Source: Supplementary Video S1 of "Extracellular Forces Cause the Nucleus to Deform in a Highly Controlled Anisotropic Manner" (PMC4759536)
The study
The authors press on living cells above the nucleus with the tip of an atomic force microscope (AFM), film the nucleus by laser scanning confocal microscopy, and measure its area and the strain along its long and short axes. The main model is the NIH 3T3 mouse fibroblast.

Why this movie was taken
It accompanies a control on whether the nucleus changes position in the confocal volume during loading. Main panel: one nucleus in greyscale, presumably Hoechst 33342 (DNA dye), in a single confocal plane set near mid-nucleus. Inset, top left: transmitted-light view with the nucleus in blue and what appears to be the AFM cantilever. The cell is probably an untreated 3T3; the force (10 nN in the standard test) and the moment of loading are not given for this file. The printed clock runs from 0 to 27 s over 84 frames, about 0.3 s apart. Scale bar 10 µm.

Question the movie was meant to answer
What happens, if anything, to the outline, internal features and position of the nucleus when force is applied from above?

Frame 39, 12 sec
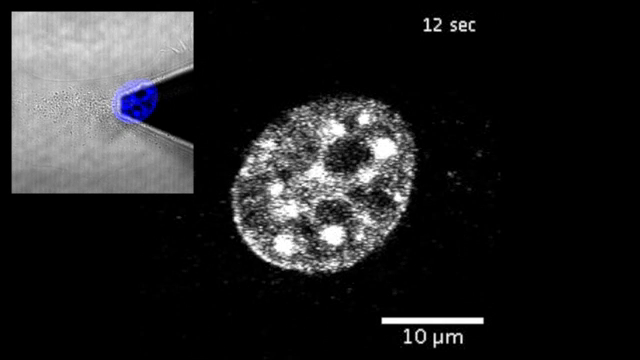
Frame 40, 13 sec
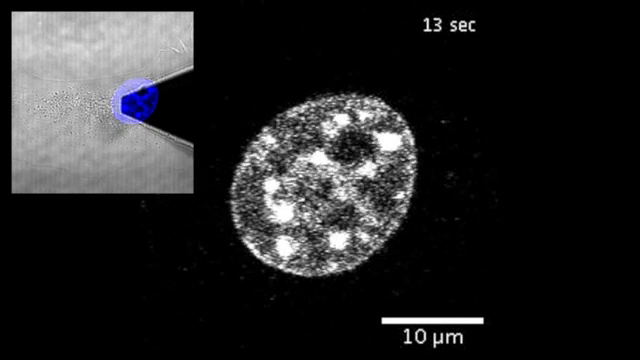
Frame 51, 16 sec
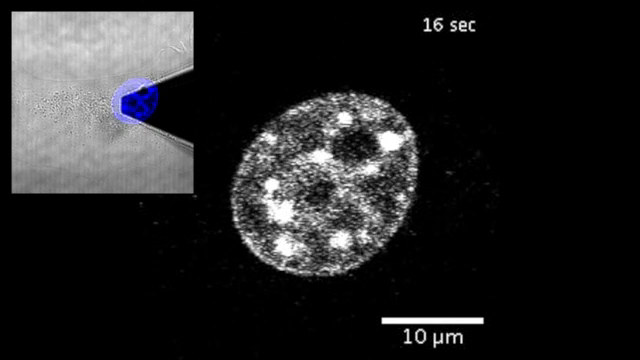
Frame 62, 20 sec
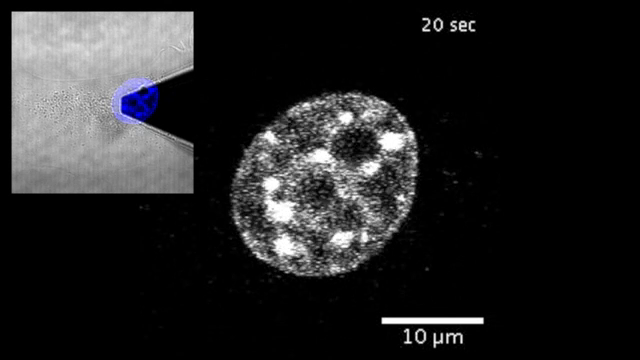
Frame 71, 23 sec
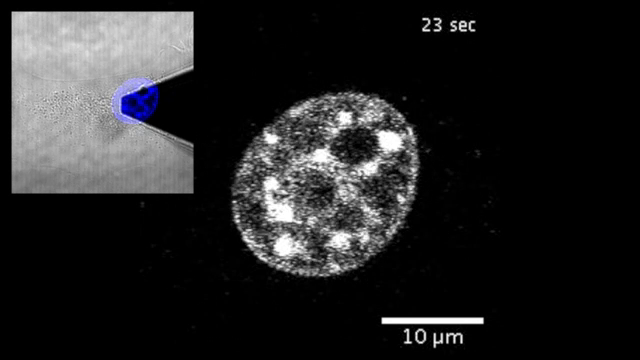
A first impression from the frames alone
The envelope yields mainly across its short axis, and the part that does not recover is on the same axis. Seen: in the loading frame the outline gains roughly 4% along its short axis and 2% along its long one. After release it ends about 3% smaller in area than at the start, through loss of width rather than length. Inference: the nucleus may be more compliant across its length because perinuclear actin, microtubules or lamina tension hold the long axis, so a roughly symmetric push gives a directional strain. Caveat: the blurred upper-left rim lies at one end of the short axis and sharpens under load, so part of the extra width could come from sectioning a sloping wall at another level.

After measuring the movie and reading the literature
Pressed nucleus widens sideways, then ends narrower
In the one nucleus filmed, pressing with an AFM tip widened the outline about twice as much across its short axis as along its long axis, which is the source paper's main result, and after release the imaged outline became slightly narrower than before, which the paper does not mention and one focal plane cannot prove.

What cannot be tested comes first. There is one nucleus, one loading, one release and one focal plane. Plane height, 3D shape, cause and repeatability are out of reach.

The first reader's numbers are nevertheless right. The nucleus enlarges within one frame interval at frames 39-40, stays large until frame 71 and shrinks back at 72. Loaded, its outline is 5-6% larger in area, about 2% longer and 3.2-3.8% wider, at every threshold. An artificial 2%/4% stretch is recovered correctly.

Is the extra width only an edge effect? Partly, perhaps. Sharp rim alone gives 2.0% and 4.05%, but with an honest error interval the difference is not certain, and without the upper-left rim it is unconstrained. A model containing both strain and rim slope fits best and roughly halves the strain, or more. In favour of a real directional strain, chromatin spots matched one to one give 2.3% and 4.3%, with an interval excluding equality, and slope alone fits worse than strain. Spots can still pass through the plane.

This loading result is the source paper's title finding: 1.7% and 4.9% in 32 cells, repeated with projected 15-minute volumes, a spherical tip and isolated nuclei. On mechanism, the paper gives microtubules the long axis and actin the short one. Another AFM study of the same cell line instead finds bulging across long-axis actin-cap fibres and links that to nuclear anisotropy. The reader's mixed mechanism is therefore partly supported in print and untested here.

After release, "does not recover" is the wrong description. Width is back at frame 72, then falls 2-3% below the start while length returns to normal. Dimming explains under half a percent, and both ends of the short axis move inward. But the loss is not significant on sharp rim, spots shrink on both axes, and two halves of the resting period already differ by 0.4%. I favour a changed section height, at about 40%. A test of that idea did not help it: slope alone fits worse than directional strain. Lift by an adhering tip is possible, since the paper's force trace dips below zero at release. A side-view study found no lasting height change.

Nothing in the six figures, Figs S1-S2 or the text describes the unloaded nucleus. What is left as new is one unreported, unproven overshoot in one nucleus. The main finding is the paper's own.

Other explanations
LOADING
1. Sectioning of the sloping rim explains all of it (the first reader's caveat). For: upper-left rim sharpens (7.3 to 4.5 px); slope term improves the fit; rim subsets inconclusive. Against: slope-only is worse than strain (AIC 64.2 against 54.8); spots 2.3/4.3%; the paper's projections. About 12% as the whole cause; likely as a contributor.
2. Lever or tip geometry sets the direction. For: whole-outline direction lies nearer the perpendicular to the lever (84-120°). Against: sharp-rim interval 79-141° includes the short axis; Fig. S1e shows no clear dependence in 16 cells; spherical tip also anisotropic. About 8% as the main cause.
3. What holds the long axis. Microtubules: nocodazole makes strains nearly equal in the paper. Actin: disputed. The source finds short-axis strain rises when actin is lost and assigns actin to the short axis; PMC6453879 instead finds, in NIH 3T3, that cap fibres along the long axis make the cell bulge across them, and says this can explain anisotropic nuclear deformation. Lamina/chromatin: isolated nuclei stay anisotropic; extra lamin A increases anisotropy, TSA lowers it. Untested here.

AFTER RELEASE
4. True narrowing (passive or active). For: both ends move in, strain model preferred over slope. Against: about 4 s, one plane, core brightness does not rise (110.6 before, about 110 after), subset intervals include zero. About 25%.
5. Adhesion to the retracting tip lifts the cell. For: the force trace in Fig. S1f reaches about -4 nN at release; a side-view study saw nuclear motion at adhesion ruptures, using a fibronectin-coated bead. Not visible here. About 15%.
6. Focal or lateral drift, or segmentation residue. For: pre-load halves differ by 0.4% in width. Against: change follows release within about a second. About 13%.
7. Bleaching. Integrated brightness falls about 15% but dimming gives under 0.5%. About 7% as the main cause.

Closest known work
PMC4759536 (source, opened): nearest. Same loading anisotropy, same experiment, many cells. Left over: the outline after unloading.
PMC6453879 (opened at keyword passages): AFM indentation of NIH 3T3; cell bulges across actin-cap fibres. Same direction idea; membrane and actin imaged, not a nuclear outline; no unloading overshoot in the passages read.
PMC5784156 (opened at keyword passages): side-view AFM; no measurable lasting change in nuclear height after retraction. Same press and release; measures height, not in-plane width. Weighs mildly against lasting change.
PMC8730821 (opened at keyword passages): review; pipette-deformed nuclei relax after release, while spread nuclei are said to be shaped irreversibly. No AFM overshoot in the passages read.
PMC8186481 (search result only): anisotropic nuclear compression under osmotic stress.
Refs 15, 22 and 23 of the source also report short-axis anisotropy; known only through the source.

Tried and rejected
Rejected: bleaching/threshold as the main cause of the post-release loss; whole-nucleus sideways shift (both short-axis ends move in); measurement bias to one axis (imposed stretch). Withdrawn: my first claim that the loading excess clearly survives on sharp rim alone; block bootstrap makes it inconclusive. Withdrawn: the firm statement that the stretch is 18-30° off the short axis; the sharp-rim interval includes the short axis. Tested and not decisive: rim slope as the cause of the post-release loss. First spot fit allowed doubled matches and was replaced by one-to-one matching. Not runnable: focal height, second cell, treatments.

